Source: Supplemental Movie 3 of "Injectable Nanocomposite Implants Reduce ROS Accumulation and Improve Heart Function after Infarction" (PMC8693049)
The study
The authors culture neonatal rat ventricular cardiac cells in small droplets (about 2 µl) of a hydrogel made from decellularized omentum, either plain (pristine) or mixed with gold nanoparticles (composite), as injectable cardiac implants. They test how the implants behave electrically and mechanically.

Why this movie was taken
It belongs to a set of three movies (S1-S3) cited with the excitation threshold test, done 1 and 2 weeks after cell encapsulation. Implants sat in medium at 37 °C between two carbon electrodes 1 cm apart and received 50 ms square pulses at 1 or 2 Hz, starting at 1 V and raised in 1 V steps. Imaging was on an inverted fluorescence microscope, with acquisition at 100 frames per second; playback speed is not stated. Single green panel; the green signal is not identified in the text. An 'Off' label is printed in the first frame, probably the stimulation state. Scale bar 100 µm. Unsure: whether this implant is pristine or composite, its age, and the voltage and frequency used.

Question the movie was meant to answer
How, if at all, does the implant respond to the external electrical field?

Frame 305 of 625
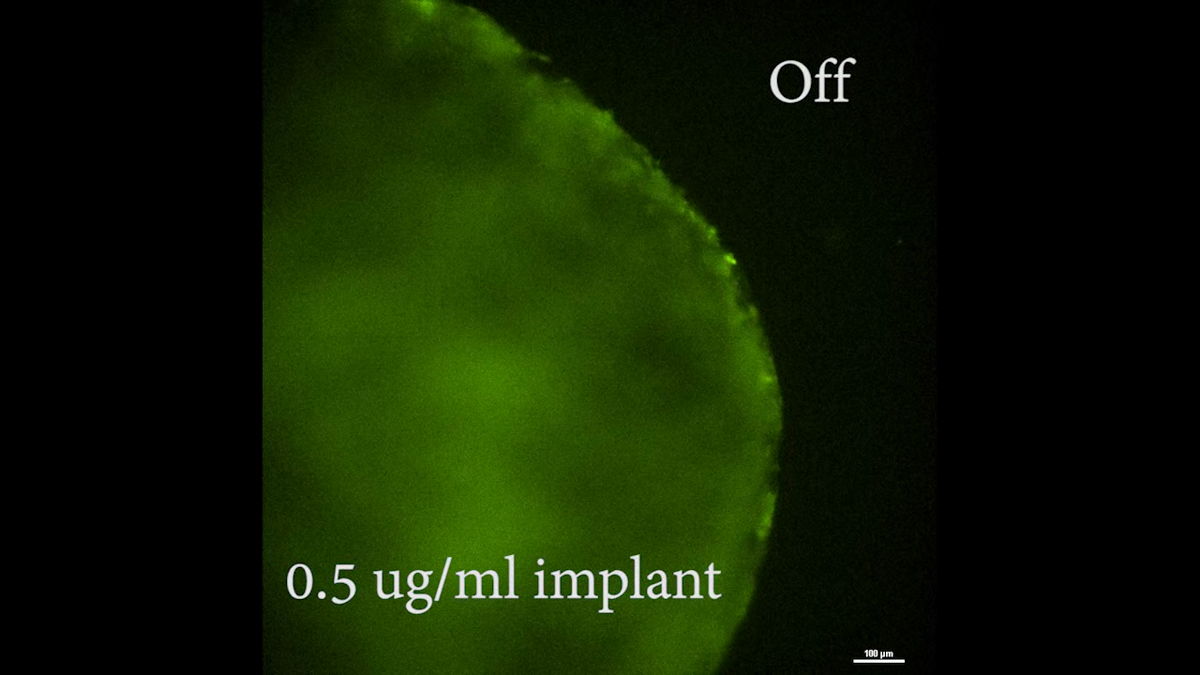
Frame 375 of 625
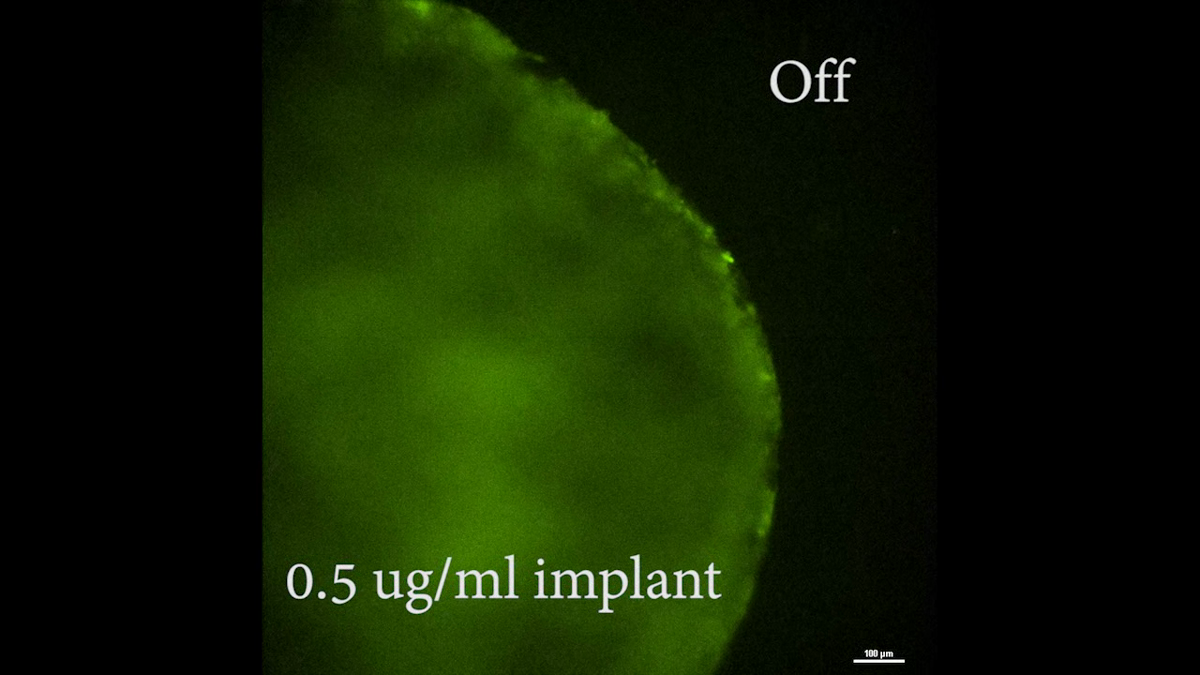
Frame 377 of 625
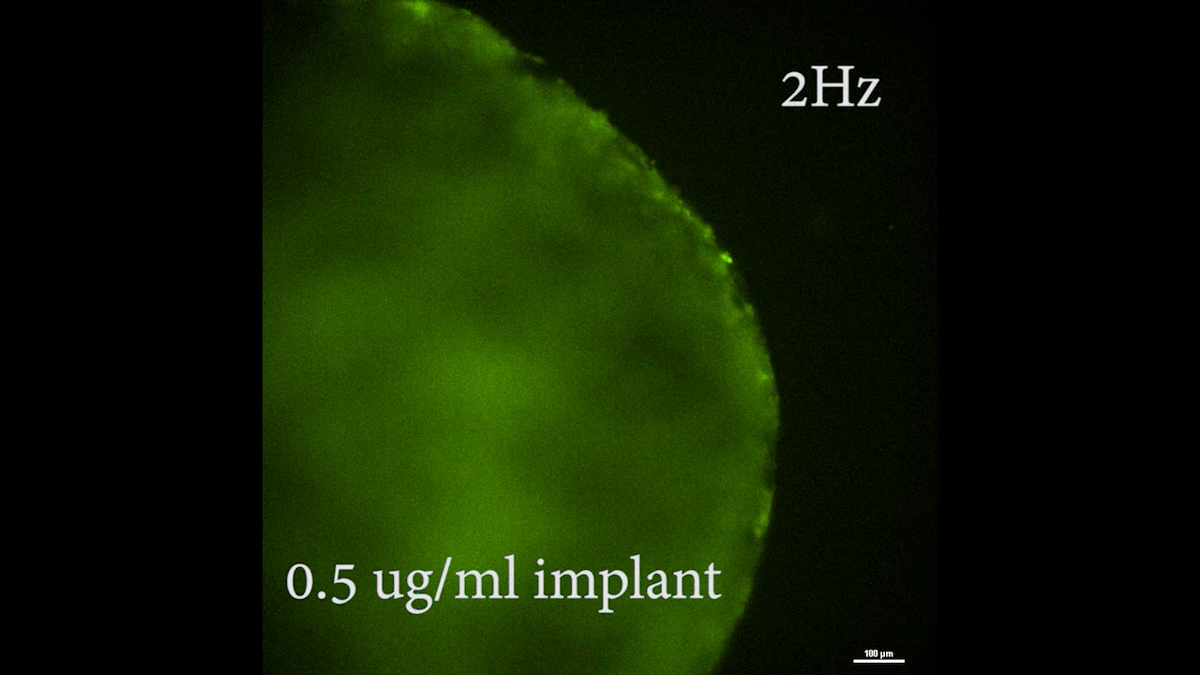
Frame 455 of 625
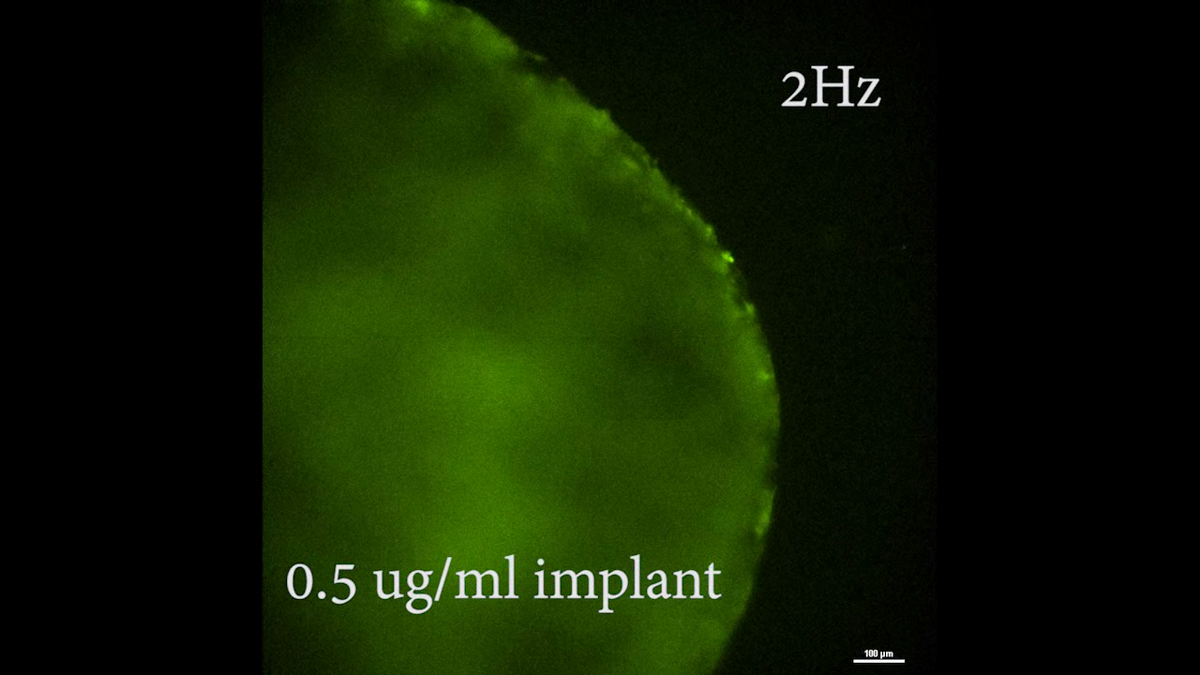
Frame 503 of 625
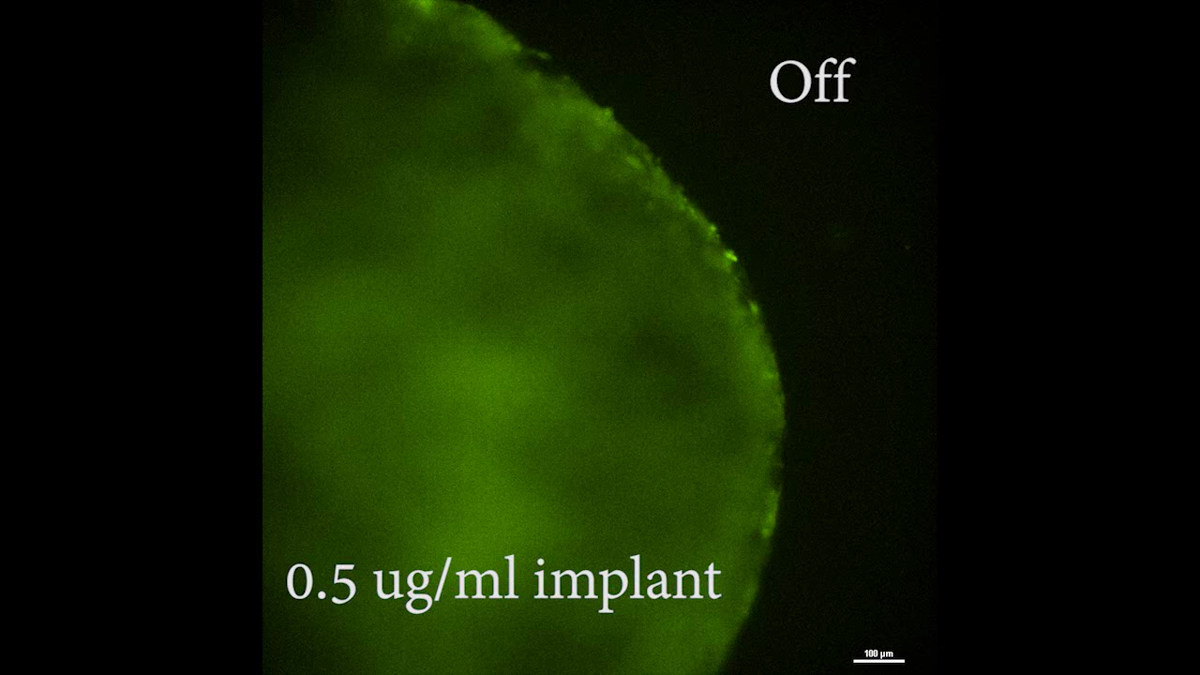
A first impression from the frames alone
Tissue that the field captures is hardly recruited by the implant's own beats. In beats of the pulse trains the uppermost rim brightens and the upper flank draws inward with the rest. In the beats near 303 and 564 the uppermost rim barely brightens, and the brightest cell is pulled mainly along the margin toward the most outward point. Established: a field depolarizes cells in parallel, whereas a spontaneous beat must propagate through gap junctions. Inference: the upper and lower rim may be poorly coupled, with block or strong decrement between them, and field pacing hides it. If so, whole-implant capture and a low excitation threshold cannot be read as evidence of electrical continuity, which is the property a conductive additive is meant to improve.

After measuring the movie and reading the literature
Paced implant's upper edge misses spontaneous beats
In one lab-grown heart-muscle droplet containing gold particles, 1 Hz electrical pulses make the whole visible edge contract, but in both beats that the droplet made by itself the lower edge contracted fully while the uppermost edge moved about a quarter as far and was mostly dragged along.

What the movie cannot show comes first. There is no identified calcium or voltage signal, no point stimulation and only two own beats in one implant, so electrical block is untested.

What is seen is robust. The low-gold (0.5 µg/ml) droplet makes one beat of its own about 3.2 s after each pulse train. In six of six reference beats (five at 1 Hz and the first at 2 Hz) the upper rim moves inward 0.77-0.81 times as far as the lower rim. In two of two own beats the ratio is 0.36, while the lower rim makes its full 8 px excursion. Four edge thresholds agree; the uppermost 60 px falls from 0.79-0.90 to 0.20-0.26. The upper rim slides toward the lower tissue, the upper interior brightens 1.1-1.4% instead of 4.8-9.0%, and no late upper contraction follows.

Several measurements narrow the first reader's claim. The rim at arc 160-300 px shortens normally in own beats, so the towed part is the very top, close to the frame edge; the local strain difference there is near the noise. The brightest cell is rotated, not pulled mainly along the margin. The uppermost rim still brightens about 5%. And 2 Hz pacing is itself uneven: the top alternates beat by beat, with the flank in opposite phase, but the lower-middle rim alternates mildly too, and upper brightness peaks when the top moves least.

I infer that the own impulse activates one territory and the field both (about 50%); poor cell coupling as the cause is about 35%. Weak contraction with intact conduction, or uneven muscle layout, remain real rivals. The authors' own low-gold actinin image is dark and patchy on one side, which fits uneven muscle, but it is a different implant.

The other movies barely help. The 50 µg/ml movie has one tiny Off event seen in three of four rim regions; the pristine one has none. Gold and plain therefore cannot be compared.

The paper defines threshold as synchronous contraction of the entire implant and reports voltage and rate; I found nothing on own beats or regional recruitment in the text, Figure 3, the supplement text or Fig. S2. That field pacing excites at once while local impulses must travel is known (PMC8828044), as is out-of-phase alternation in poorly coupled rat cultures. What remains is a new case of a known kind, and a caution for this implant: capture by a field is not proof of continuity.

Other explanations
1. Upper tissue is activated but contracts weakly in own beats, coupling intact: about 22%. For: fragile beat strength at 2 Hz; motion patterns can differ although propagation is uniform. Against: the first 2 Hz beat after rest is full.

2. Different muscle layout or focus depth: the own beat starts deep or off frame and a 2D rim view shows only altered geometry, or actinin-poor tissue merely transmits force: about 15%. For: rim segment 160-300 px shortens normally; Fig. 3e patchiness. Against: the same upper rim moves 5.4-8.0 px when paced, so it, or tissue pulling on it, can contract.

3. Mechanical sequence: early tissue stretches late tissue, all activated: about 10%. Against: upper and lower half-rise agree within about 0.5 file frame by interpolation, finer than the sampling, and no late hump. Delays under 80 ms are not excluded.

4. Artefact (drift, focus, labels, threshold, repeated clip): about 3%. Still windows give near-zero motion; four thresholds agree; the two own beats lie at different drift levels.

5. Generally weak own beats: rejected, lower rim full.

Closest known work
Nearest, PMC8828044 (opened): human engineered heart tissue; strong field pulses give near-instant calcium throughout, one-ended pacing gives a travelling wave, and spontaneous beating is said to be probably dyssynchronous. Same: field pacing synchronises what propagation does not. Left as new: own beats leaving one edge towed, against pacing of the same edge, in a gold-containing implant, shown by motion only.

PMC4829862 (opened): neonatal rat monolayers with reduced connexin 43 show out-of-phase alternans islands. Same cells and resembling 2 Hz behaviour; differs in voltage mapping, 2D, no own-beat comparison.

PMC7511828 (opened): human iPSC sheets, spontaneous and paced motion differ, centre perhaps passively stretched, although propagation is uniform. Supports rival 1.

PMC6795503 (opened): conductive scaffold review; keyword passages hold no such comparison.

PMC9330822, PMC10236434 (listing only): gold hydrogels for cardiac repair.

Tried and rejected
Edge-threshold artefact (four thresholds agree). Sampling artefact for 2 Hz alternation (index at most 0.02). Drift, bleaching, label changes. Repeated clip. Weak own beats everywhere, and rest effect. Late upper beat. Conduction time: not measurable at 80 ms. Whole upper flank silent: rejected. Upper tissue captured 2:1 at 2 Hz: not established. Alternation as unique to this implant: not established; the 50 µg/ml movie has index 0.24-0.33 in two small noisy regions, pristine 0.01-0.10. Searches gave no paper with the same paired comparison.

